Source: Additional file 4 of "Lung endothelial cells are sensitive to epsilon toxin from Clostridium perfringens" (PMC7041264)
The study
The authors test how epsilon toxin (Etx), a pore-forming bacterial toxin, acts on a mouse lung endothelial cell line (1G11), and compare it with MDCK, a canine kidney epithelial line already used to study this toxin. Etx is made as a precursor, the prototoxin (pEtx), which is activated by proteolytic cleavage.

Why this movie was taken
It belongs to a live-imaging set in which MDCK or 1G11 cells received 50 nM Etx or pEtx at 37 °C. Here confluent MDCK cells receive pEtx, the negative control. Single panel, overlay: grey is differential interference contrast (cell shape); red is propidium iodide, added before pEtx, which marks nuclei of dead cells. Confocal microscope, one picture about every 77 s; the printed clock runs from about -9 min to 1 h 47 min. Time zero is probably pEtx addition, but this is not stated. Scale bar 20 µm.

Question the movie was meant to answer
Do cell shape and propidium iodide staining change over time in MDCK cells exposed to pEtx, and if so, when and in how many cells?

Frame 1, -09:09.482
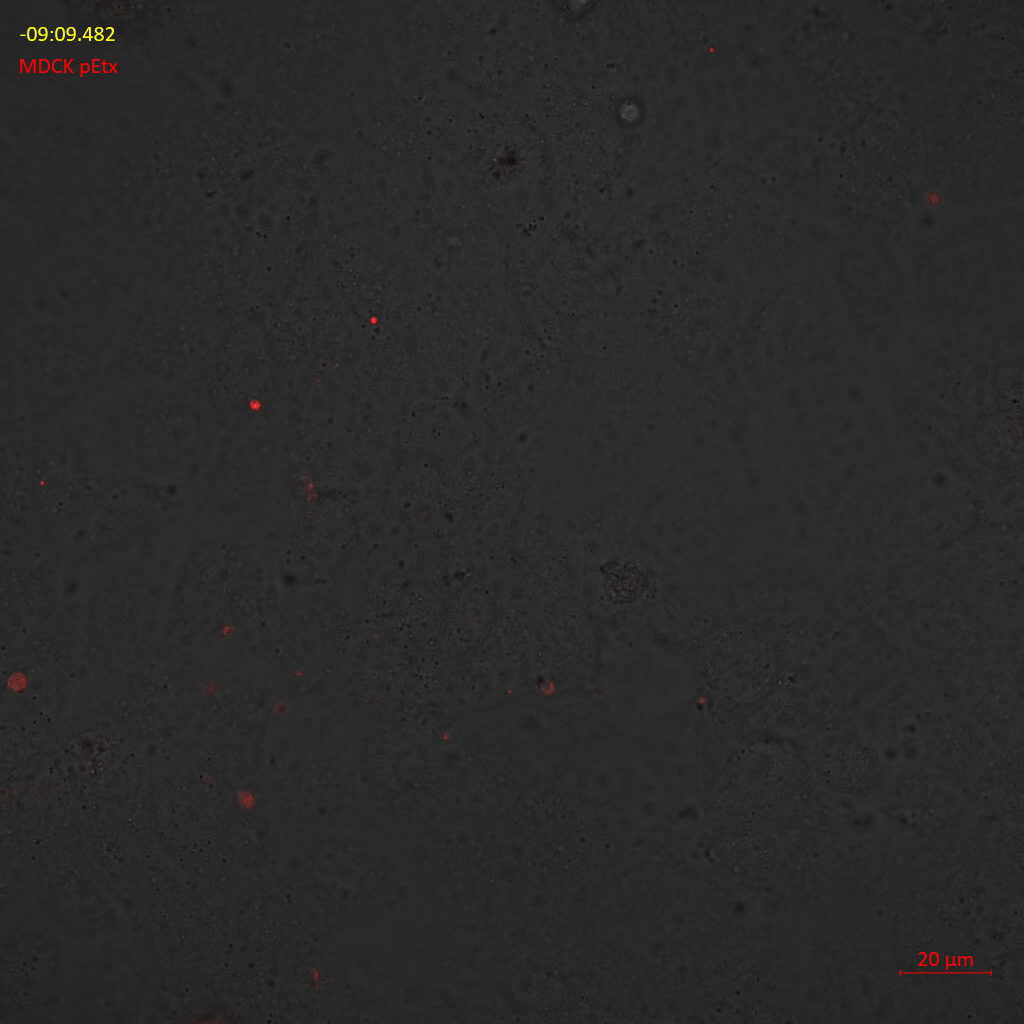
These MDCK cells form a confluent kidney epithelium, a flat sheet in which neighbours are joined by junctions and each plasma membrane keeps its ion gradients and volume under control. Active epsilon toxin is known from other work to bind MDCK cells, probably through the membrane protein MAL, and to assemble there into a heptameric pore. Potassium then leaks out, sodium, chloride and water enter, and the cells swell and die. The prototoxin can still bind but is inactive until proteases remove its terminal peptides [PMC3140917], so the experiment asks whether binding without a pore leaves the cells unharmed, and whether the cells themselves activate any of it.

At about nine minutes before time zero, probably before pEtx is added, the sheet looks flat and continuous, with fine granules and vesicles, faint cell borders and no widespread rounding or blebbing. Propidium iodide, which enters only through a broken membrane and brightens on nucleic acid, marks roughly twenty scattered bodies, and the dim edge of something larger shows at the lower border. Most bodies are only 1–5 µm across, smaller than a healthy MDCK nucleus, so they are probably shrunken or fragmented nuclei and debris from cells that died earlier. They set the background death; most of the sheet excludes the dye, so its membranes are intact.

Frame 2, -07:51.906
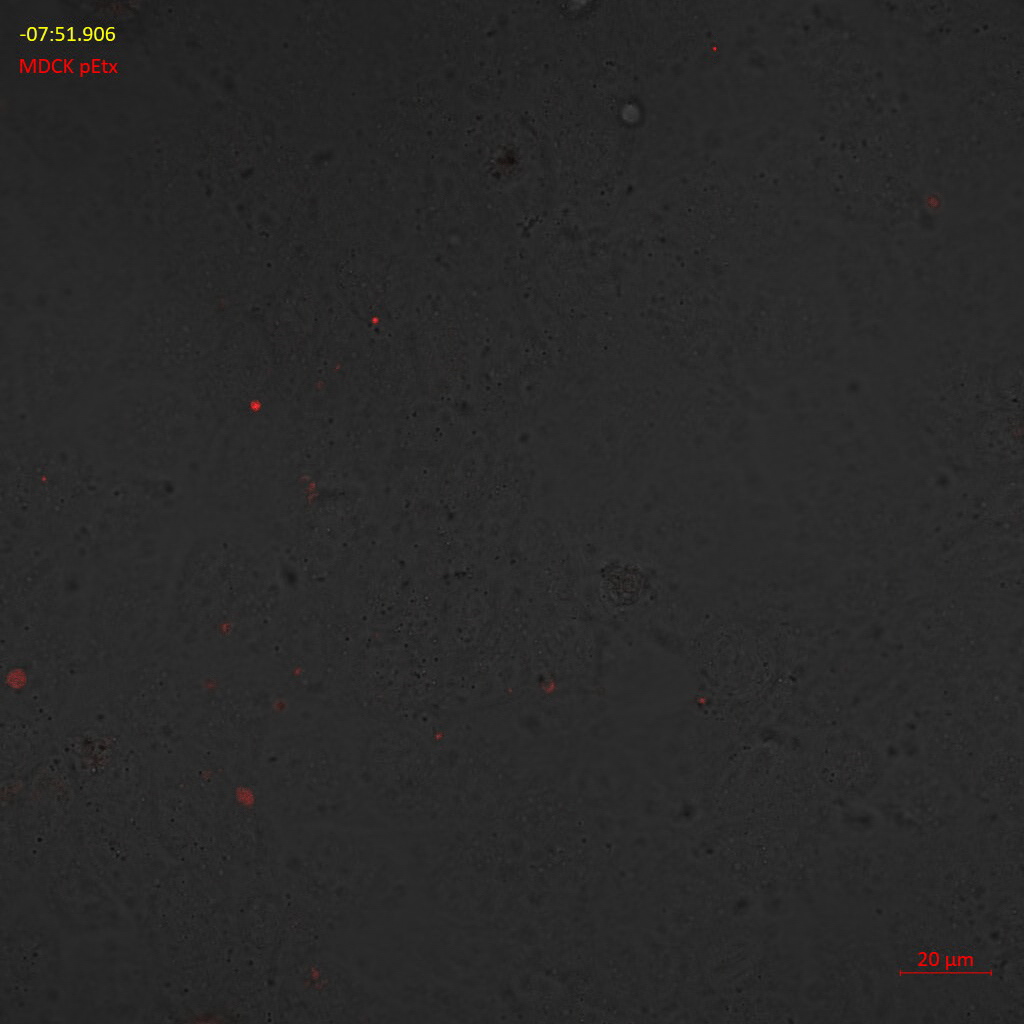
The epithelium is holding steady: over these 77 seconds no new nucleus takes up propidium iodide, and no cell swells, rounds or blebs. The same scattered bodies stay stained at about the same brightness, which supports reading them as remains of earlier deaths rather than cells now losing their membranes.

The living cells are not static, though. Their small granules change position relative to one another by about a micrometre or so, probably through vesicle transport along the cytoskeleton mixed with passive jiggling; one interval cannot separate the two. A few stained fragments also shift by up to 1–2 µm in different directions while the brightest ones barely move, so this is not simply the whole field drifting. These fragments may be resting on the moving cell surface or have been engulfed by neighbours, as epithelial cells can do with dead cells. This is the resting activity against which any effect of the prototoxin must be judged.

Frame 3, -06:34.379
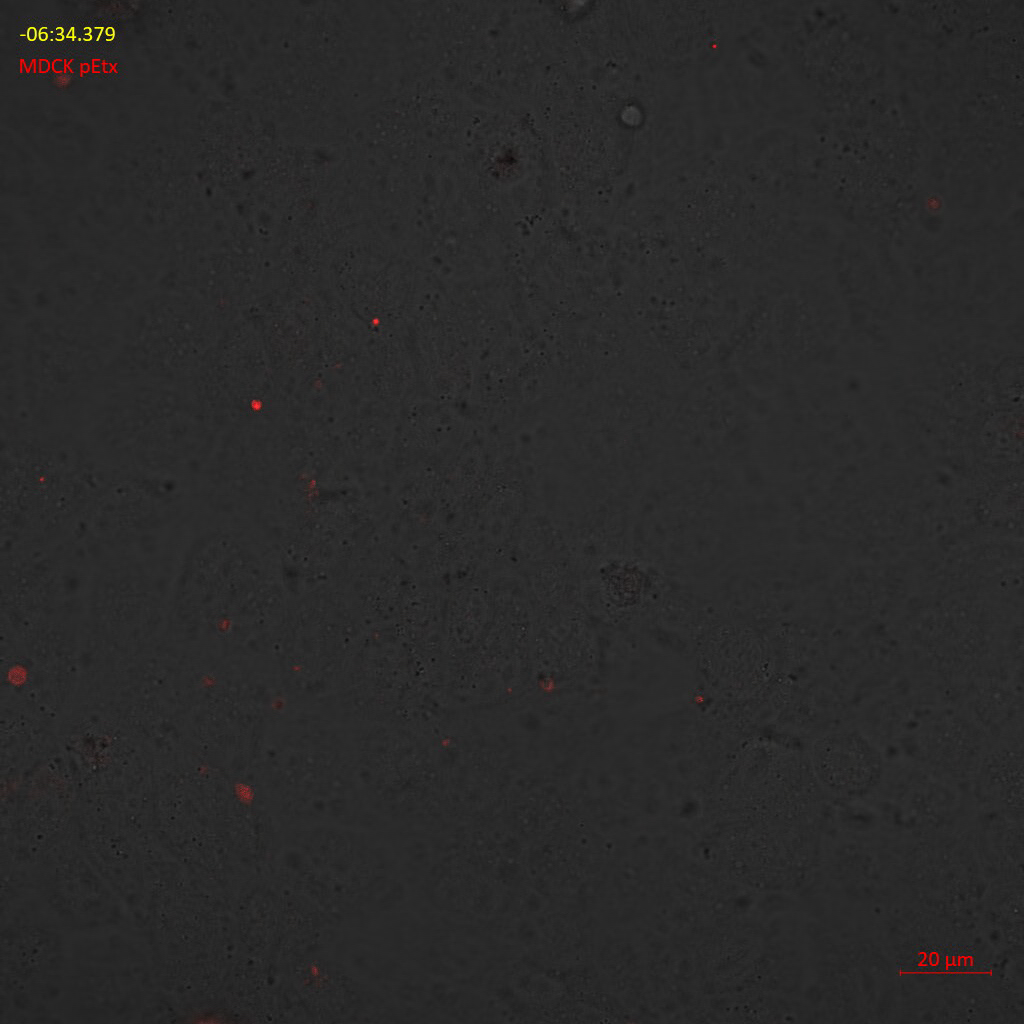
The epithelium still keeps its membranes sealed: no cell visibly swells, rounds or blebs, and nearly all nuclei exclude propidium iodide. One faint stained body, about 3 µm across, now shows near the upper left corner, where none was evident 77 seconds earlier. It is smaller than a healthy MDCK nucleus and no cell changes shape around it, so it is more likely a dead fragment that drifted or moved into the focal plane than a cell that has just lost its membrane. If it is a new death, it belongs to the background, because it comes before time zero and so probably before prototoxin.

The brightest two remains keep their place and intensity, while a small stained fragment lower in the sheet shifts by about 2 µm. That fits loosely held or engulfed debris being carried along, as suggested earlier. Granules in the living cells keep rearranging over about a micrometre, the same resting activity as before.

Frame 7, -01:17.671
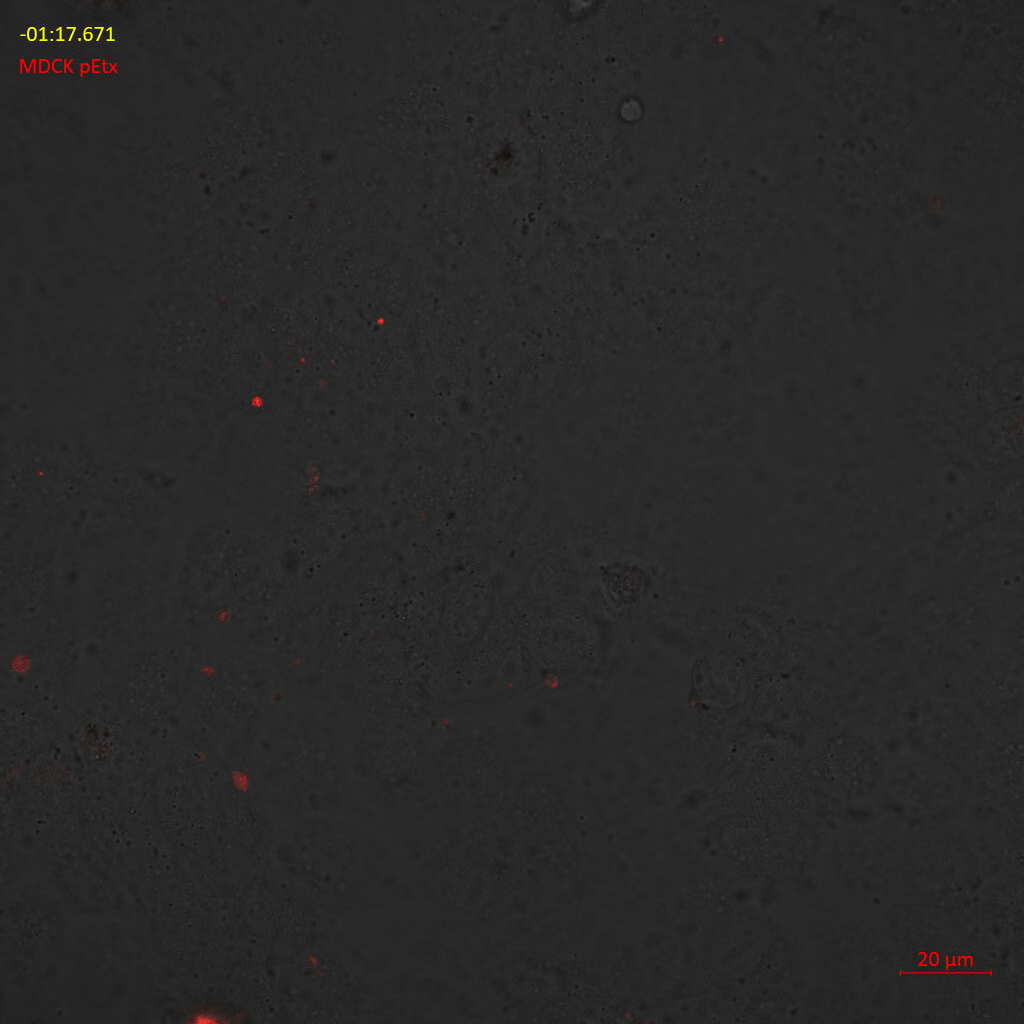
The epithelium keeps its membranes sealed over these five minutes: no healthy-sized nucleus clearly fills with propidium iodide, and no cell blebs. The faint stained body in the upper left corner is gone after shifting by roughly 10 µm or more, which supports loose floating debris rather than a new death.

A rounded outline about 12 µm across has become distinct in the lower right of the sheet, beside a fading stained fragment. It excludes the dye, so it may be a living cell that is rounding, perhaps to divide, or simply a nucleus or cell edge entering focus. It is worth following.

Most stained remains have moved the same way, by about 1 µm in the upper sheet and 2–3 µm in the lower left. Stage drift probably contributes, but the unequal shifts suggest that the sheet or its debris also creeps. The brighter body at the lower edge has probably moved further into view or focus. All this precedes time zero, so it is baseline activity.

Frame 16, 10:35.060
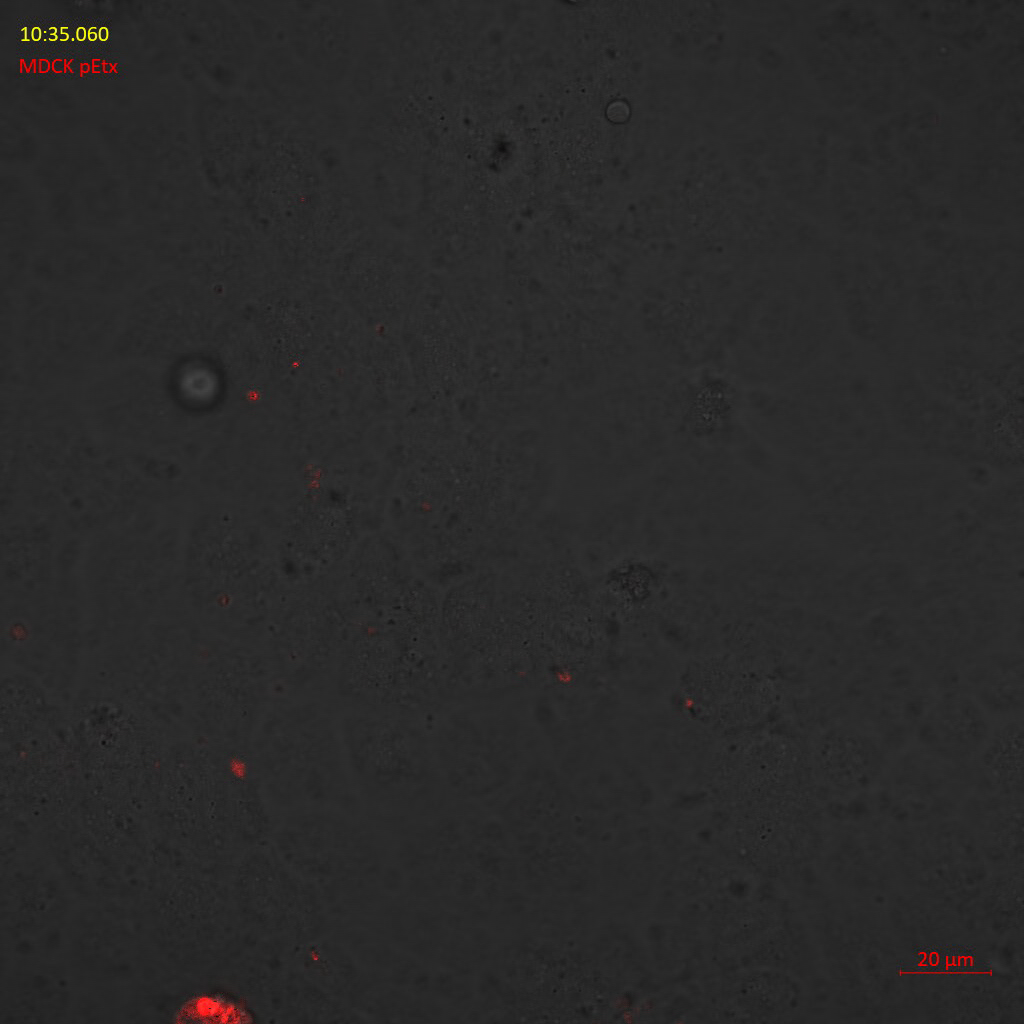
The epithelium crosses time zero, probably the moment of prototoxin addition, and over ten minutes no nucleus newly stains and no wave of swelling or blebbing appears. In other work, active toxin drives rapid potassium loss from MDCK cells [PMC3140917], but dye entry can come later, so this sealed sheet fits a pore-blocked prototoxin without yet proving it.

One cell does change. Right of centre, a granular outline about 12–13 µm across appears between about 2.5 and 4 minutes, and tightens to about 8 µm by 8–10 minutes. It excludes the dye. It is probably a single epithelial cell contracting, as cells do before a sheet expels them, although a rising focal plane may help to reveal it.

The large stained body at the lower edge was already stained before zero. It has moved inward by about 4 µm, exposing a dead cell or cluster about 17 µm wide with lobed, probably condensed chromatin. Elsewhere, stained remains shift unequally, one by about 7 µm at the left edge, and several dim, probably through slow creep and a small focus change. A stained clump and later an unstained round body, which travels about 12 µm in 78 seconds, both probably float above the cells. The rounded outline noted earlier has faded without dividing, favouring a focus effect.

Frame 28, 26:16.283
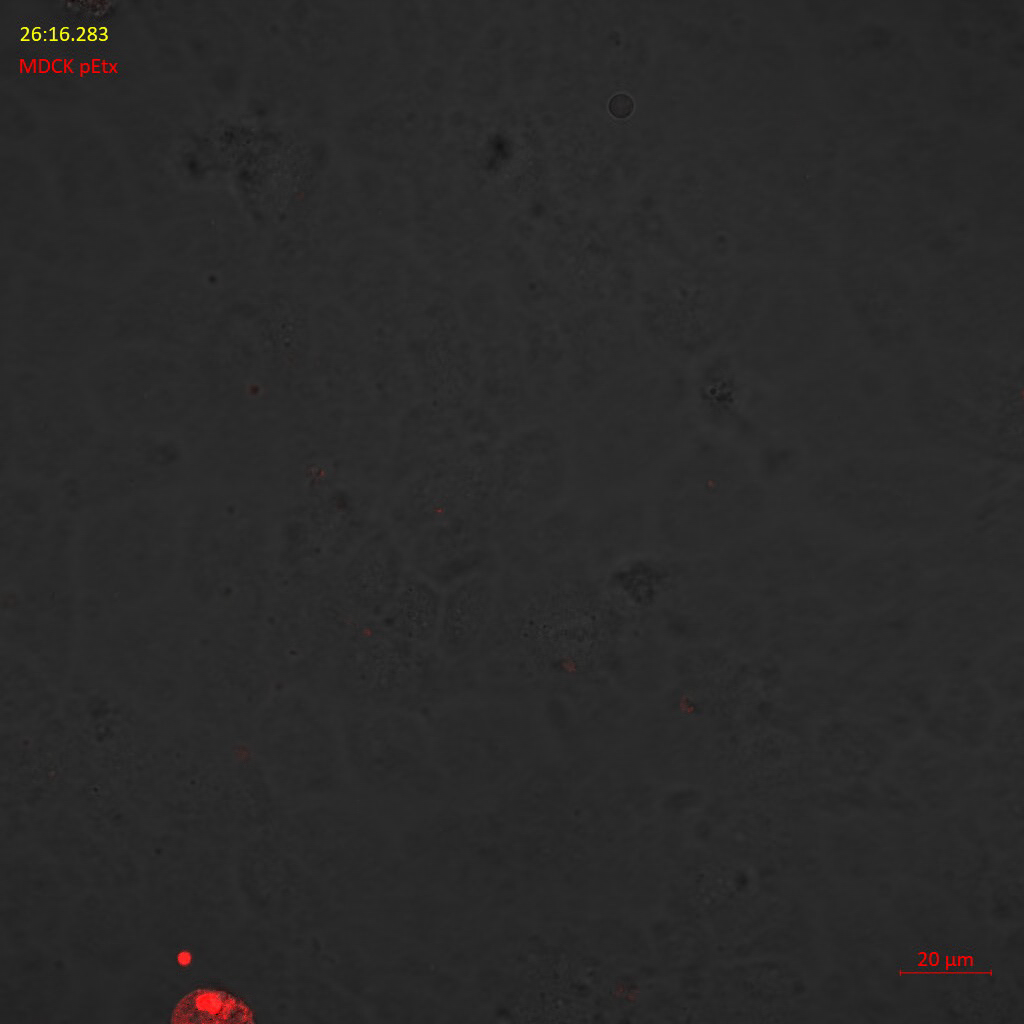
The epithelium as a whole stays sealed about 26 minutes after time zero: no healthy-sized nucleus takes up propidium iodide, and no wave of swelling or blebbing appears. Polygonal borders, including a three-way junction near the centre, become clearer as focus shifts upward, and show that neighbours remain joined.

The main event is local. In the upper left, an area about 13 by 16 µm darkens at its rim at about 12 minutes, draws in to about 12–13 µm by 14.5 minutes, and by 18–22 minutes has gathered into a dark granular knot with lobes around it. Right of centre, the earlier contracting cell tightens to about 6–7 µm. Both exclude the dye. They are probably cells being squeezed out of the sheet. Untreated MDCK sheets also extrude single cells, most of which shrink just before they leave [PMC12571905], so two such cells do not by themselves point to prototoxin, and pore-driven death would swell cells rather than shrink them.

A bright 3–4 µm fragment near the dead cell travels about 24 µm in its last 78 seconds, so it floats. Round loose bodies also pass over; one that looked unstained shows faint patchy dye once it comes into sharp focus at about 18 minutes. The small remains dim while the large dead cell stays bright, which fits a focus shift better than bleaching.

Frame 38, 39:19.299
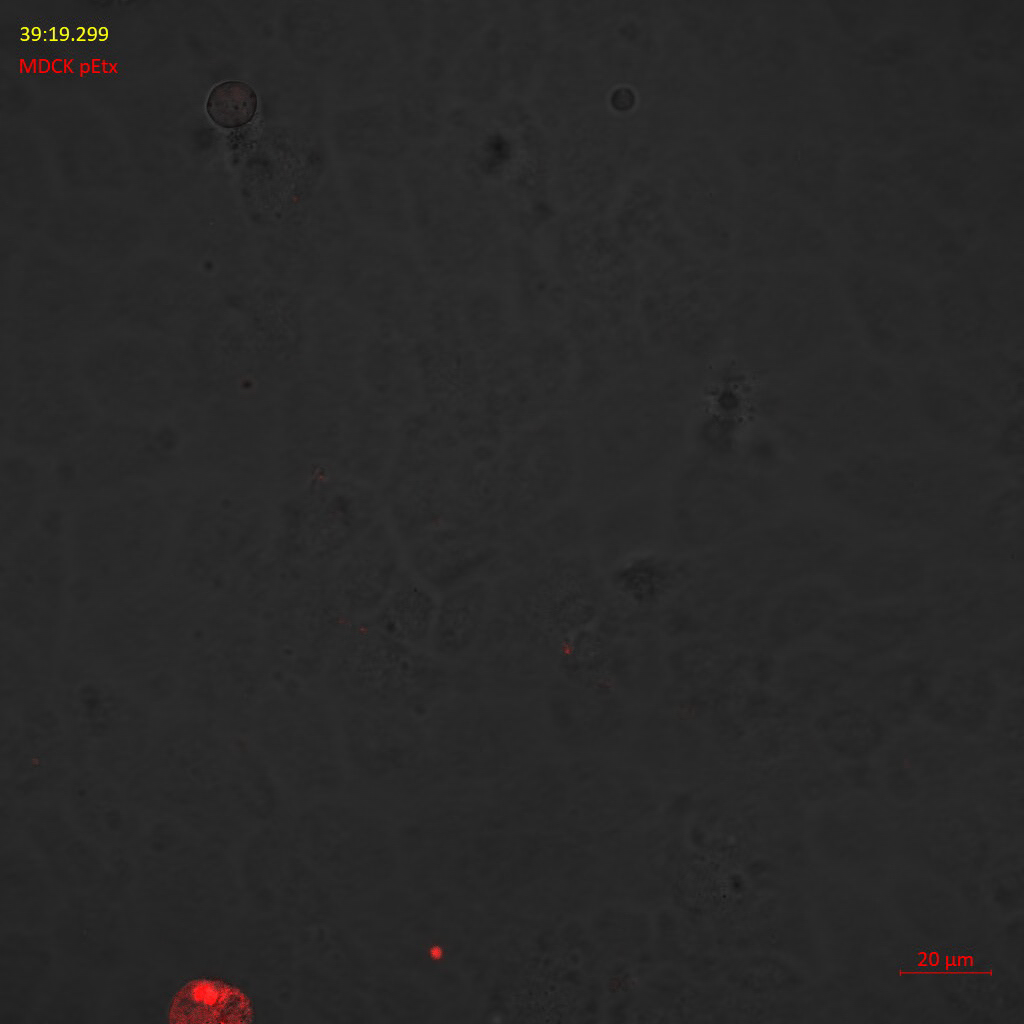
The epithelium still behaves as a sealed sheet at 39 minutes: cell borders, including the central three-way junction, hold, and no healthy-sized nucleus fills with propidium iodide. Two single cells, however, now round up at its surface.

At the granular knot in the upper left, a round body about 6 µm across pops out at 30 minutes, enlarges through a two-lobed stage, and by 34 minutes is one sphere about 10–11 µm wide, with granules inside and a collar of vesicles joining it to the sheet. It carries faint, speckled dye, far weaker than the dead cell at the lower edge. Its growth from the contracted knot makes apical extrusion of that cell the best reading; one large bleb is possible, and a loose cell landing there is unlikely. Right of centre, the other contracted cell becomes a compact dark core about 5–6 µm across, ringed by small blebs by 37–39 minutes, still without dye, as in apoptosis or fragmentation. Two isolated cells do not suggest widespread pore formation.

The small unstained sphere to the right has held its place since before time zero, and its change from bright to dark fits a rising focal plane. Bright fragments keep appearing and vanishing near the dead cell, as floating debris would.

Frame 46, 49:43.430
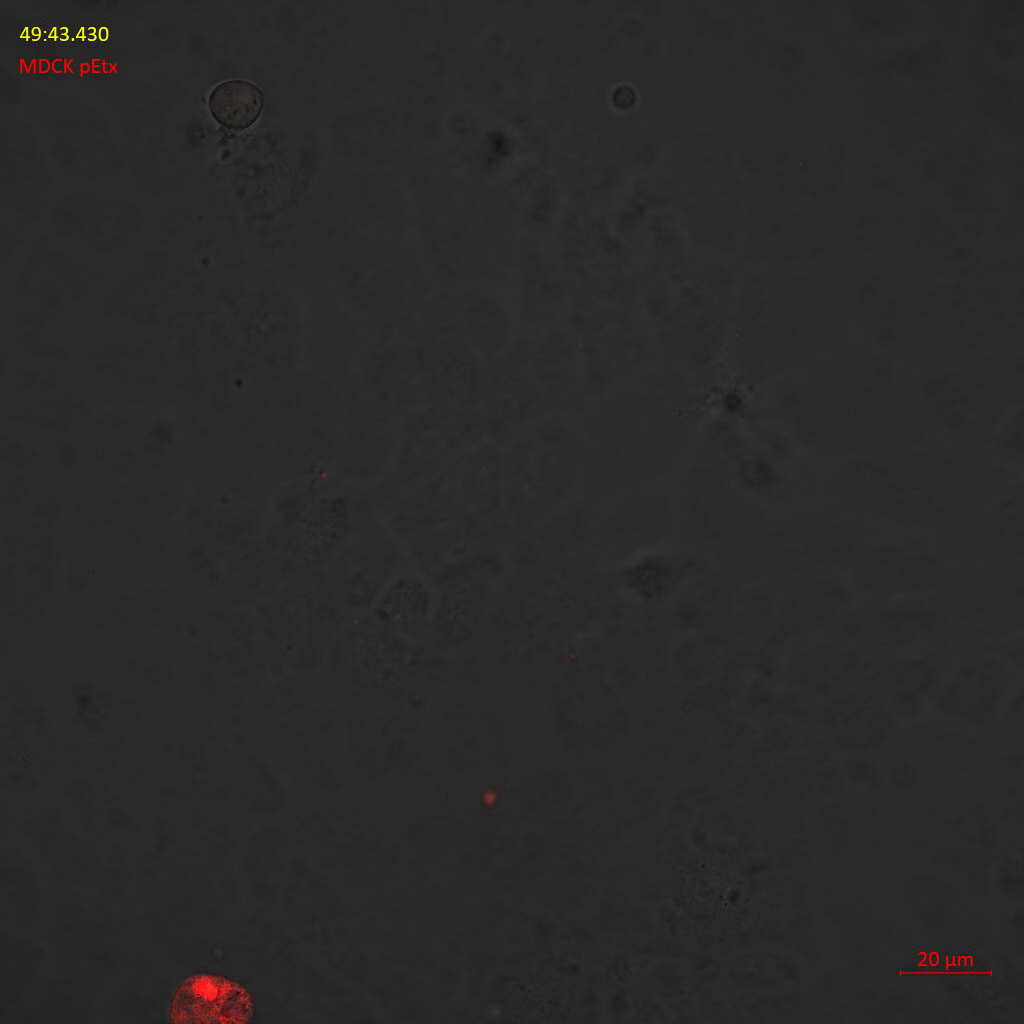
The epithelium keeps its barrier intact at almost 50 minutes: cell borders persist around the centre, and oval outlines that are probably nuclei exclude propidium iodide in the lower right of the sheet. In the companion movie of active toxin, most MDCK nuclei are stained by this stage, so the result supports a prototoxin that forms few or no working pores and is not appreciably activated by these cells.

The sphere in the upper left has stopped growing quickly and stays about 11 µm across, with faint speckled dye that does not rise and a collar of vesicles still linking it to the sheet. A lysing cell would probably enlarge or flood with dye, so it is more likely an extruded cell whose membrane is still largely closed. The dark core right of centre has shrunk to about 4–5 µm and still carries small blebs or vesicles without dye, like a cell breaking up. Nothing spreads from either cell to its neighbours.

A stained fragment about 3–4 µm wide wanders and reverses, moving 3–23 µm in 78 seconds. If it is one body, the longest steps exceed Brownian motion, so some fluid probably flows above the cells. The dead cell at the lower edge keeps its width.

